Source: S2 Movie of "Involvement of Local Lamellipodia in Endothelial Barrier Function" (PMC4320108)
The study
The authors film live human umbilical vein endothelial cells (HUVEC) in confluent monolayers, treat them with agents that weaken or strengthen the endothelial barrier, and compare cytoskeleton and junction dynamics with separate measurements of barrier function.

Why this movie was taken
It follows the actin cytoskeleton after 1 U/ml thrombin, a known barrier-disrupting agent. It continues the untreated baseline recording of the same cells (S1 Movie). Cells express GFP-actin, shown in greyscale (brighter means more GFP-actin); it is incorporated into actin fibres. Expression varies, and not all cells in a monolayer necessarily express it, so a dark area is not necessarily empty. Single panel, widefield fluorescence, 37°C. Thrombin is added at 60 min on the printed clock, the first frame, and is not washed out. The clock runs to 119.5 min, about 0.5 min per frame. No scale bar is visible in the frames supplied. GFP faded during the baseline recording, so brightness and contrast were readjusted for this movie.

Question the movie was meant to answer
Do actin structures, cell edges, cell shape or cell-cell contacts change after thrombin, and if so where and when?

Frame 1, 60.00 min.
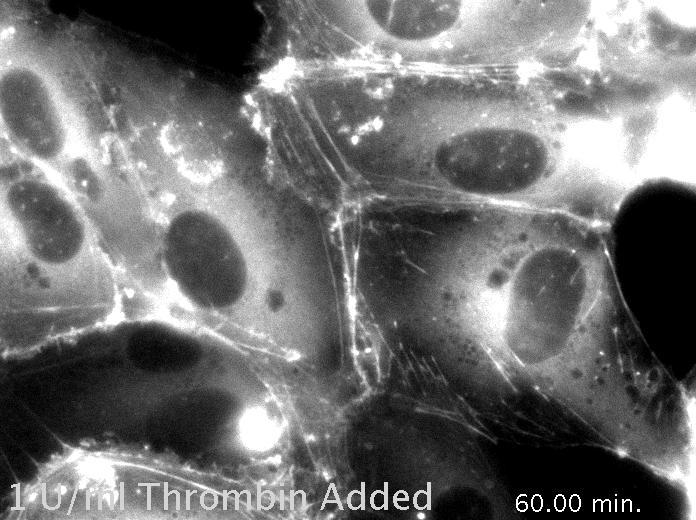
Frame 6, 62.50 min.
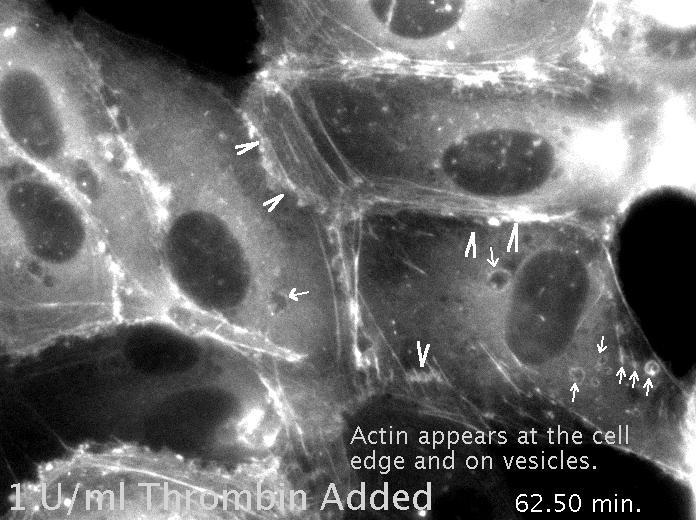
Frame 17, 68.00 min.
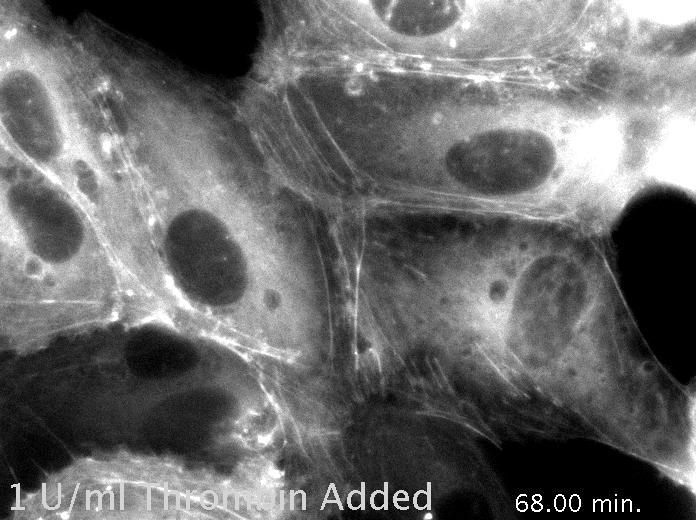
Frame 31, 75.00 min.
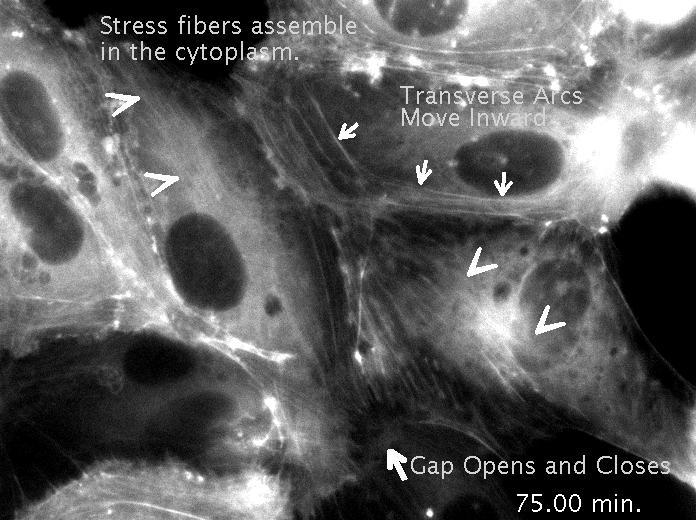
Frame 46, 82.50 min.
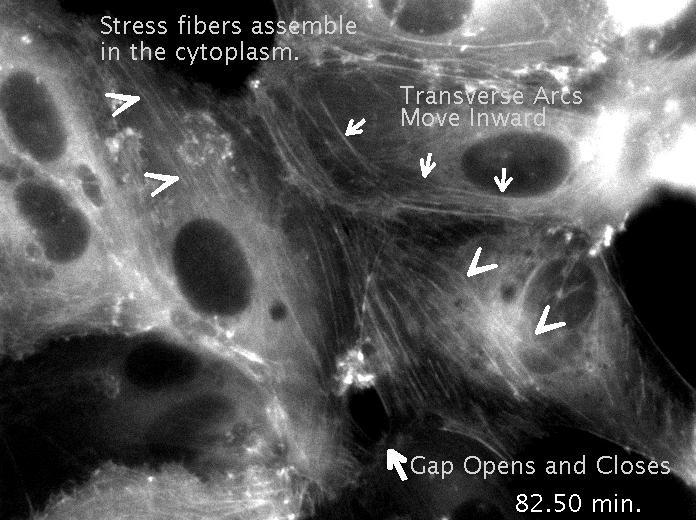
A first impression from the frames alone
The cell centre dims and its nucleus unveils within about 1.5 min, then the change reverses. Seen: at 60 min bright cytoplasm surrounds and veils the right-hand nucleus. By 61.5-62.5 min the surround is much dimmer and the nucleus is sharply dark, while the thin side brightens; from about 63.5 min the centre refills. Known: calcium can trigger a fast formin (INF2)-dependent actin reset, but this moves actin from the cortex towards the cell centre, roughly opposite to this pattern. Inference: this may be a brief flattening or outward flow before contraction, which could briefly favour contact. Monomer consumption by new coats and edges is the alternative.

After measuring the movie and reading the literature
Actin haze briefly fades around the nucleus
In some blood-vessel lining cells (7 of 16 measured after thrombin), the hazy actin around the nucleus fades within about one to three minutes relative to the thinner parts of the cell; in the clearest cell it returns within about ten minutes.

The tests that would settle the cause cannot be run: no movie opened has thrombin with a volume marker, a filament probe, a calcium dye or a vehicle addition. What follows is the observation and how far it extends.

In the right-hand cell of S2 the perinuclear haze falls from 207 to 113 display units by 3 min after thrombin, the nucleus darkens from 105 to 71, and the thin left side rises from 67 to about 100. The haze is back by 70 min. With pixels chosen only from the baseline movie, the bright-to-dim ratio falls 38%, against a worst baseline change of 19%. The reader's description holds, but the trough is nearer 3 min, the nucleus loses contrast rather than gaining it, and the dimming is concentrated left of the nucleus: a full ring falls only 8%, within baseline.

The wider claim is weaker. On the same ratio test 3 of 7 cells in S2 and 4 of 9 in S5 pass after thrombin; two S2 cells go the other way. After S1P, 3 of 9 in S5 and 5 of 6 in S4 pass, but S4 was refocused at that moment. Only 1 of 9 S5 cells passes after both agents. Perinuclear rings alone fall in nearly all S4 and S5 cells, but the whole field also falls 3-5%, so a small common dimming contributes.

Focus is an unlikely sole cause: complete defocus barely changes the halo, and in S5 sharpness falls at thrombin and rises at S1P while the bright zone falls both times. Bleaching cannot raise the thin zone.

My preferred account, inference at about 50%, is that part of the diffuse pool joins new filaments at edges and on vesicles, which appear and fade on a similar schedule. Against it, the thin-side gain is diffuse and outlasts the edge bands, and gains do not fully match losses. The reader's flattening remains possible at about 25%; nuclear area did not change, but height was not measured.

The paper already reports brief movement of GFP-actin to junctions and vesicles, and Fig 1A prints the dimmed centre unmarked. S4-S7 Figs plot protrusions and fibre velocity only. The known calcium-mediated actin reset moves actin the other way. What is left as new is the central loss and its time course in a subset of cells: a real but modest extension of a reported response.

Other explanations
1. Flattening or outward flow (the reader's idea), about 25%. For: diffuse thin-side gain (+40% in the right-hand cell). Against: nuclear area unchanged, but height is unmeasured. Not excluded.
2. Focus change, about 12%. For: sharpness rises during the S2 dip; a refocus coincides with S4 and with S5 thrombin addition. Against: full defocus has a small effect; in S5 sharpness falls at thrombin (4.32 to 3.91) and rises at S1P (4.13 to 4.68) while the bright zone falls both times.
3. Illumination, scaling or bleaching, about 5%. For: whole field falls 3-5% at each S4/S5 addition, and every S5 and S4 bright zone falls together, which partly meets the reader's own refutation test. Against: bright-zone falls of up to 21-33% exceed this, and the S2 thin zone rises.
4. Fluid-addition effect, about 8%. Not tested; S9 is weak.
5. Classical calcium-mediated actin reset (cortex to centre): opposite direction at 30 s sampling; a shorter first phase could be missed.

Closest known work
PMC4320108 (opened, passages and figures above): the nearest result, same movie. It reports the gain at edges and vesicles and a movement there; left as new are the central loss, its time course and its presence in a subset of cells after thrombin and S1P.
PMC5140269 (opened, passages): calcium-mediated actin reset; same speed and reversibility, modest F/G-actin rise, but Lifeact and cortex to perinuclear ER, the opposite direction.
PMC6872576 (opened, passages): thrombin triggers nuclear actin assembly via Gq and INF2 in NIH3T3; same stimulus, different readout.
PMC4750094, PMC10717653, PMC4755738 (abstract openings only, not opened): early peripheral actin bundles after thrombin; ionomycin-induced mitochondrial actin.

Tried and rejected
Claim that the same S5 cells clearly dip twice: withdrawn, 1 of 9 passes the stricter test. Claim that all tested S4 ROIs fall: withdrawn, the hand-placed c4 ROI rose 155 to 193 and background also fell. Claim that the left cell dips: not above baseline. S5 C hand-placed ROI did not fall after thrombin. Ring test in S2: 0 of 7. Conservation of total signal: not shown. Nuclear enlargement: none. Focus as main cause of the S2 right-hand-cell dip: disfavoured. First S1 null spoiled by blank frame 83, redone.

